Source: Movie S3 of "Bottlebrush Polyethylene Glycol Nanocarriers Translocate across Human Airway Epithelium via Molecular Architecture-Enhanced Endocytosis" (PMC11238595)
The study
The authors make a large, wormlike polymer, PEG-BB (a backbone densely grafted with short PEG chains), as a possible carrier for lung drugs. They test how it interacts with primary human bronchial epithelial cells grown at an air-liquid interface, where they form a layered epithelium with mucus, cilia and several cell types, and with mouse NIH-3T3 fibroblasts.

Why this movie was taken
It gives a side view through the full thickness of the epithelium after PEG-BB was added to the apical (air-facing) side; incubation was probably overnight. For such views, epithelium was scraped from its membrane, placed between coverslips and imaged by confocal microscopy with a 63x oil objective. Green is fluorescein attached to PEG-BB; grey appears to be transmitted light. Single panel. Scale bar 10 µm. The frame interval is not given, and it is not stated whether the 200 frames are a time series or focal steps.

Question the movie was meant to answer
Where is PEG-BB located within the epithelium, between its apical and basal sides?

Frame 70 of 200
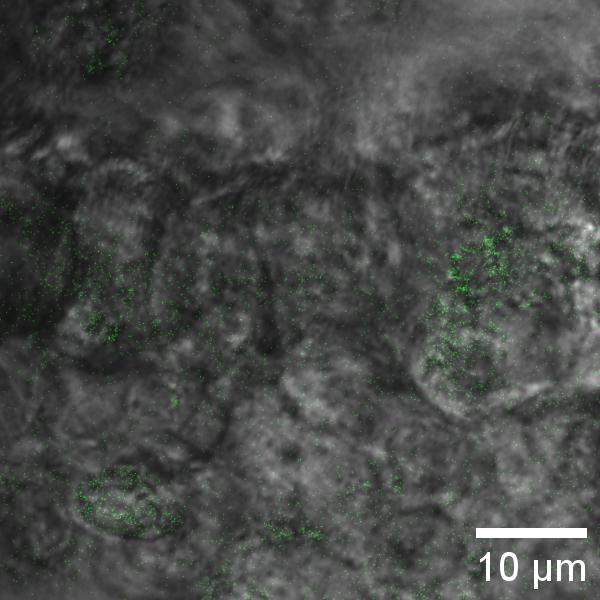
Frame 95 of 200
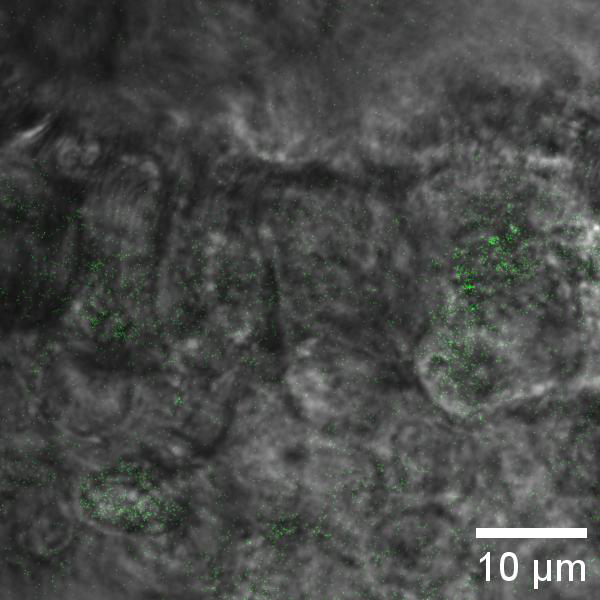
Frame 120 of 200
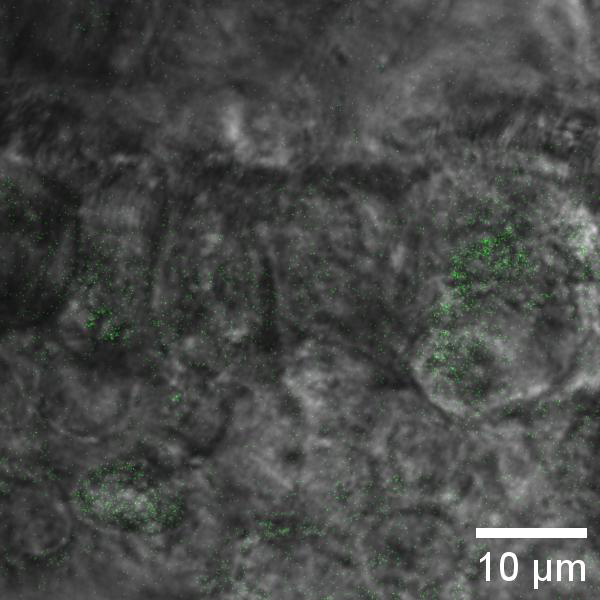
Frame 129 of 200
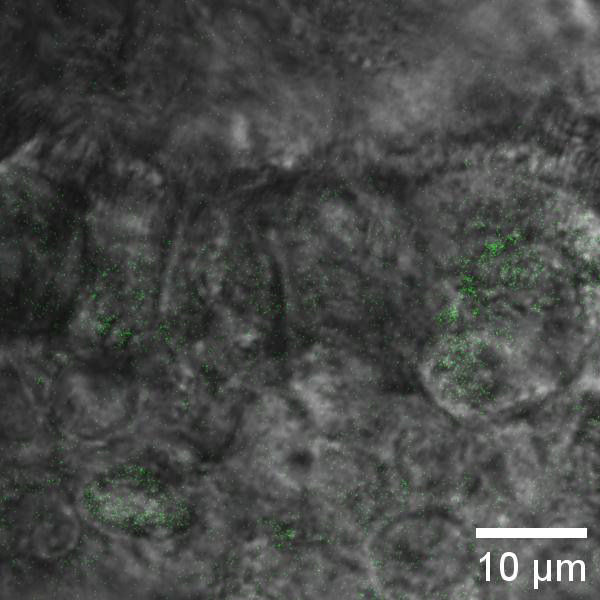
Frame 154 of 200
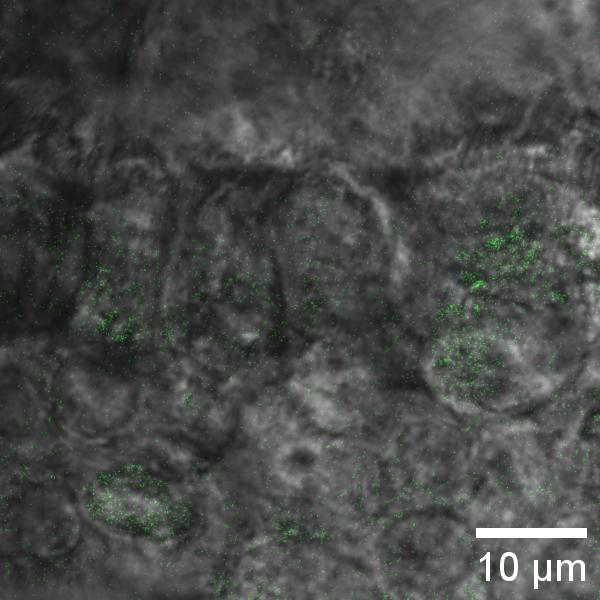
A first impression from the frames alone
The most heavily loaded upper cell appears to round up during recording. Early on, the cell's basal rim is angular and slopes gently away. From about frame 103 onward it looks more circular, and around 154–160 it curves up more steeply, with a darker gap beneath its outer side. This could be loss of basal attachment, early extrusion or injury. The luminal body is also granular and PEG-BB-loaded, so shed or damaged cells might be the ones that take up most polymer. That would change the reading from transport through healthy epithelium to uptake by compromised cells. The tissue also drifts and tilts, so a changed section through an unchanged cell is the main alternative.

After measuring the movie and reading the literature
Apparent cell rounding is probably a shifting view
One polymer-filled airway cell looks rounder late in a two-minute recording, but part of its curved edge was visible from early on and the detached tissue was drifting, so a shifting view or slight passive movement explains it better than the cell lifting off.

The first reader saw the most polymer-rich upper cell go from an angular, sloping base to a rounder outline with a dark gap, and suggested detachment, early extrusion or injury. The outline of this one cell does look different late in the movie. That it rounds up is not shown.

The decisive tests, a z-stack with membrane and viability dyes, do not exist. A further check also weakened my first answer. I had thought the whole curved edge was present from the start. Only its upper third is clear at frame 18; the lower two-thirds emerge between about frames 66 and 114, and the lower part then shifts inward by about 0.55 um. Nor do other regions change in step with the rim once the slow trend is removed: the correlation is 0.62 for tissue just below it and -0.05 to 0.28 elsewhere. A uniform focus change is therefore too simple; tilt or slight local deformation is needed.

Several findings still argue against detachment. Averaged along its length, the curved line beats at least 98% of random control arcs in 8 of 9 windows, from frame 18 to 162. The old sloping rim and the curved edge are visible together around frames 120-135, and a notch suggests the old rim belonged to two cells. The dark line beneath the rim is there from the start and does not widen at the one column where tracking stayed reliable. The bottom and left rim hardly move.

The setting favours a shifting view. The supplement gives 0.690 s per frame, so the movie lasts about 138 s. The tissue was treated with Accutase, scraped and placed between coverslips. The field drifts by about 18 px, and cells far to the left lose their original texture as much as this one does.

I put a changing optical section at about 0.70, passive deformation at about 0.23 and active rounding at about 0.05.

The wider idea, that damaged cells take up most polymer, is untested. In Movie S4, all 10 cells I fitted were near-round although their polymer signal varied about twentyfold, so roundness did not separate loaded from unloaded cells there. No rounding of a loaded cell was seen in 0 of 2 testable movies' sampled frames exceptions aside. The paper's figures show uneven uptake, and I found no airway-cell viability test. Extrusion in bronchial epithelium is known from infection. Interest is low: a caution about reading cell shape from this movie.

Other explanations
1. Slow passive deformation of detached tissue, mainly handling-related: about 0.23; may coexist with drift. For: edge shifts of 0.4-0.9 um, rim rate correlating with the tissue just below it (0.62) but not with distant regions; Accutase and scraping. Against: old and new edges coexist.
2. Active rounding, basal detachment or extrusion of the loaded cell: about 0.05. For: lower edge moves inward, change partly local. Against: no widening gap at x=545, bottom and left rim nearly fixed, no expulsion seen, no abrupt green loss. Frame-to-frame motion above the cell (rms 14.6; lumen 8.8; neighbours 11.7 and 14.8) is compatible with beating cilia but does not prove it.
3. Compromised cells take up most polymer (a separate, static claim): not supported, not excluded. In S4 (day 7), 10 hand-fitted cells were all near-round (axis ratio 1.00-1.15) yet green ranged from 0.39 to 8.6: 4 large dark cells 0.39-0.94, 1 grey 1.2, 2 ciliated 3.0-3.8, 3 loaded 6.5-8.6. Roundness did not separate loaded from unloaded cells among these 10; the three loaded ones have axis ratios 1.04-1.15 and no viability was measured. In S2, 1 elongated ciliated cell is well loaded. In S3, 1 basal oval cell is also strongly loaded.

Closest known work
Opened: PMC11238595 (source; same sample, uneven uptake, no rounding or airway-cell viability in passages read). PMC13614396 (passages), the nearest on extrusion: bronchial epithelial monolayers extrude rhinovirus-infected cells, detectable at 2 h; differs in having infection, no polymer, and a monolayer line. PMC10786149 (passages): inhaled bottlebrush PEG-oligonucleotide; brush polymer and scrambled conjugate nearly non-cytotoxic in an MTT assay; different cells.
Abstract only: PMC11852777 (live detachment of measles infectious centres from airway cultures); PMC8983651 (Accutase and surface proteins).
Left as new: nothing established. No paper linking rounding to PEG-bottlebrush uptake was found in 9 searches.

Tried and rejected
Polar contour with circle fit: no trend (radius 100-106 px), but it missed the true right edge, so not counted. Whole-arc persistence as proof that the entire edge was present at f18: withdrawn after the segment test. Synchrony across regions: withdrawn after detrending. Cross-fade fit (R2 0.34-0.68) did not separate the rim from other regions. Rim-peak tracking failed at x=560 and late at x=475-525. First S4 ellipses misplaced, redone.

